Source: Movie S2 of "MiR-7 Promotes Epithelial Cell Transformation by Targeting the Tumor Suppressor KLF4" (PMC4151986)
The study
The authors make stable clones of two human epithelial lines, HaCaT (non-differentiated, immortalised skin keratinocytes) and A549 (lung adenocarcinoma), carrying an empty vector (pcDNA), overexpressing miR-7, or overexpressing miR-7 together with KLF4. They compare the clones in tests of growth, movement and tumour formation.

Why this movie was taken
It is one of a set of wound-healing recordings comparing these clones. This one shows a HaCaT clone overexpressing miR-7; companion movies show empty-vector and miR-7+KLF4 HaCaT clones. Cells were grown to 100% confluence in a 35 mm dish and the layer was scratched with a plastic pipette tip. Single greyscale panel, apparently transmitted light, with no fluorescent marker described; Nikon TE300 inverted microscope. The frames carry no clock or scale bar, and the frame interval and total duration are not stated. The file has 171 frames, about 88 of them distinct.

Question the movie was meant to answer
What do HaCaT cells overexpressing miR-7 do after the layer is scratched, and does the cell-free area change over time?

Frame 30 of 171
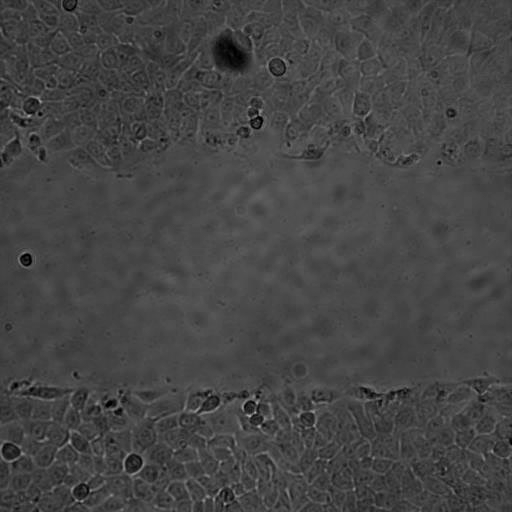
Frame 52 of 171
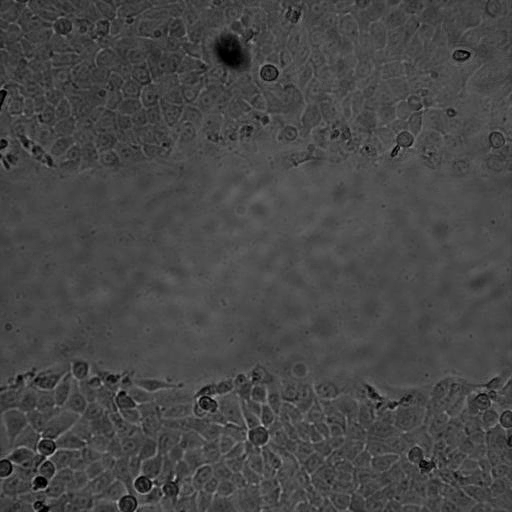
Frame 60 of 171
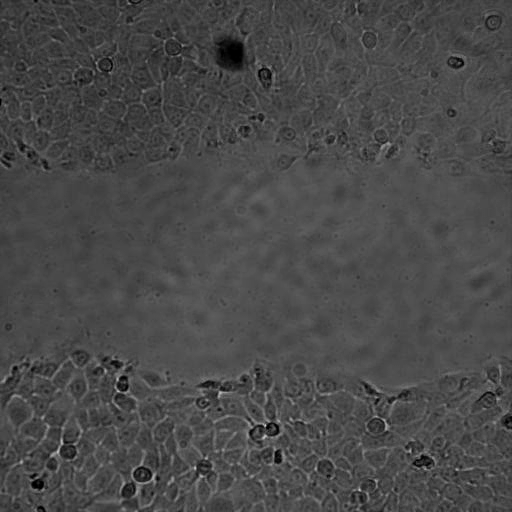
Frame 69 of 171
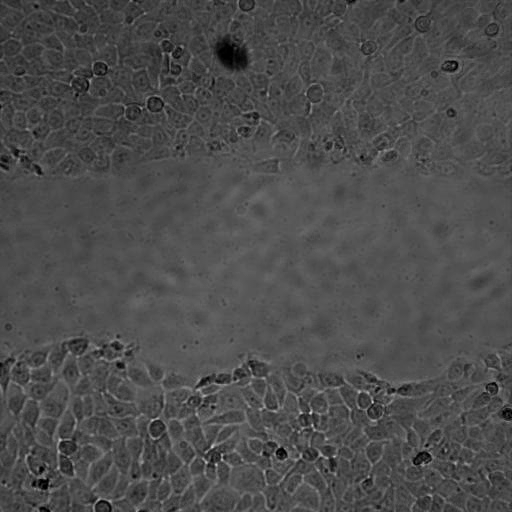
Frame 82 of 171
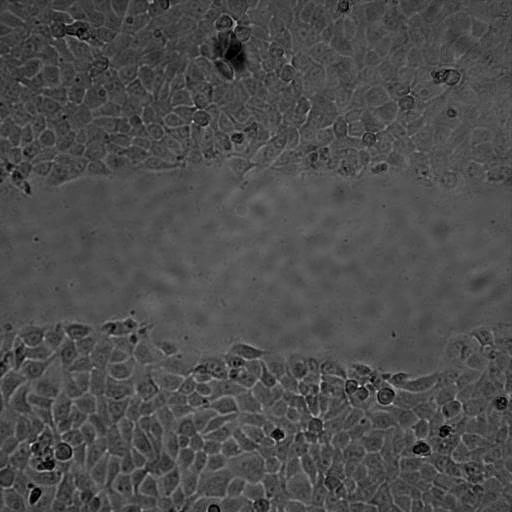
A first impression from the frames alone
Each sheet shows a rise in cell rounding at or just before its own period of faster advance. Seen: round cells become numerous in the lower sheet at about frames 30-60, and that margin leads from about 44 to 82. In the upper sheet, round clusters rise at about 82-99, and that margin catches up at about 99-116. The sheets share dish and medium but are offset in time, so a dish-wide trigger is not the simplest explanation. Inference: division may loosen or pressurise the sheet and so permit flow, or migration and cell-cycle entry may share a delayed local signal. In other epithelia, division can fluidise crowded tissue. The notes treat division mainly as a source of cells, not as a possible control on when a sheet starts to move. Two sheets in one movie give only two events.

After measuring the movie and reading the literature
Two wound edges, two separately timed rounding waves
In one scratched skin-cell layer, rounded cells became common at different times on the two sides, in both cases near the moment that side began to speed up, but two sides of one wound cannot show whether division drives movement, movement triggers division, or neither.

The tests that would settle cause were not available: no mitotic block, nuclear label, clock or replicate miR-7 wound, and I did not measure cell density. What follows concerns two sheets of one wound.

The first reader proposed that each sheet shows more rounded cells at or just before its own spell of faster advance. The file contains 40 well-separated images. Both margins were traced and checked by eye. The lower creeps at about 2 px per image, accelerates from about image 10 and passes half its top speed at image 13. The upper hardly moves until image 15 and passes half its top speed at image 20. Each then accelerates until the sheets meet, so neither has a distinct pulse.

Automatic detection of round cells followed changing contrast and was rejected. Counting by eye in time-shuffled strips, with a recount on other images, gave 9-12 round cells in the lower sheet at images 8-14, falling to 4-6; the upper sheet stayed near 5, rose from image 16 and reached 17-20 at images 21-24. Four round cells were followed to two daughters; what fraction of the rest divides is unknown.

So the separately timed waves are seen in 2 of 2 sheets. The claim of a lead is not supported: speed trails the count by about 10 images below and 2 above, and upper counts fit the lower sheet's speed equally well. Counts fit own acceleration better than the other sheet's, but that measure was chosen afterwards, and only the upper sheet passes a surrogate test (p=0.01; lower p=0.16). Of two HaCaT companions counted, none clearly repeats it: with KLF4 added, rounding rises while the margins slow; the vector movie has too few cells.

Direction is untested. I lean, at about 40%, towards spreading helping to trigger mitosis, because the lower sheet advanced faster before its wave and because expansion is known to release MDCK cells held in G2 into mitosis (PMC7617330). Against this, the steep acceleration follows the rounding rise. In serum-stimulated HaCaT sheets movement comes before mitosis (PMC6131553), which argues against division being required to start flow, though in a different setting.

The source paper plots healed area and cell-cycle profiles and notes that proliferation and motility may both contribute; what I opened (Figures 5 and S5, text passages) has no mitotic timing by margin. What remains new is a timing offset between two margins in one movie: a small case of a known coupling.

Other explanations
1. Division permits or drives flow (first reader), about 15%. For: rounding peak precedes top speed in 2 of 2 sheets. Against: top speed is set partly by closure; lags differ (10 vs 2 images); lower speed keeps rising after rounding has fallen; in S3 rounding rises while edges slow, so rounding is not sufficient in that clone; PMC6131553 reports HaCaT movement at 8-16 h and mitosis at 25-30 h after serum.
2. Shared local signal or density difference sets both, no causal link, about 25%. For: sheets differ in speed and appearance from the start. Untested.
3. Coincidence of two smooth trends, about 20%. For: n=2 sheets, autocorrelated counts, post hoc choice of acceleration, upper counts also fit lower speed (0.84-0.86). Against: swapped-sheet acceleration correlations are negative; difference series r=0.88.
4. Focus/contrast artefact in the counts, under 5%. An automatic detector did follow contrast and was rejected. Against: lower counts fall while contrast rises.
5. Round cells are dying: true of some dark clumps; 4 followed round cells divided, the rest are unclassified.

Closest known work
Nearest, PMC7617330 (opened at search passages): burst of mitotic entry in dense MDCK monolayers expanding after stencil removal, via E-cadherin tension and Wee1. Same: mitotic burst in an expanding sheet. Left as new: only that two facing HaCaT margins of one scratch had waves at different times, each near its own acceleration; one movie.
PMC6131553 (opened at passages): HaCaT serum-triggered migration with mitoses later; same line, no wound.
PMC9371707 (opened at passages): HaCaT quiescence exit, early tension and motion, divisions at 24-30 h.
PMC4696517 (abstract only): mitotic rounding pressure under confinement; plausibility for rival 1.
PMC13404738 (abstract only): growth-driven compressive stress closes large gaps; resembles rival 1.

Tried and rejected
Texture-only edge finder failed on gap ripple; replaced by static-pattern subtraction. Automatic ring detectors followed outline contrast; replaced by shuffled manual counts. Checks failed, a check returned nothing, a check stopped at its last print after giving the results quoted. Lag analysis gave inconsistent lags. Regional lower counts at img8-14, about 18/15/12 left/middle/right (hand tally), barely follow the margin lead of about 28/10/4 px. Density, velocity fields inside the sheets and A549 movies were not measured.

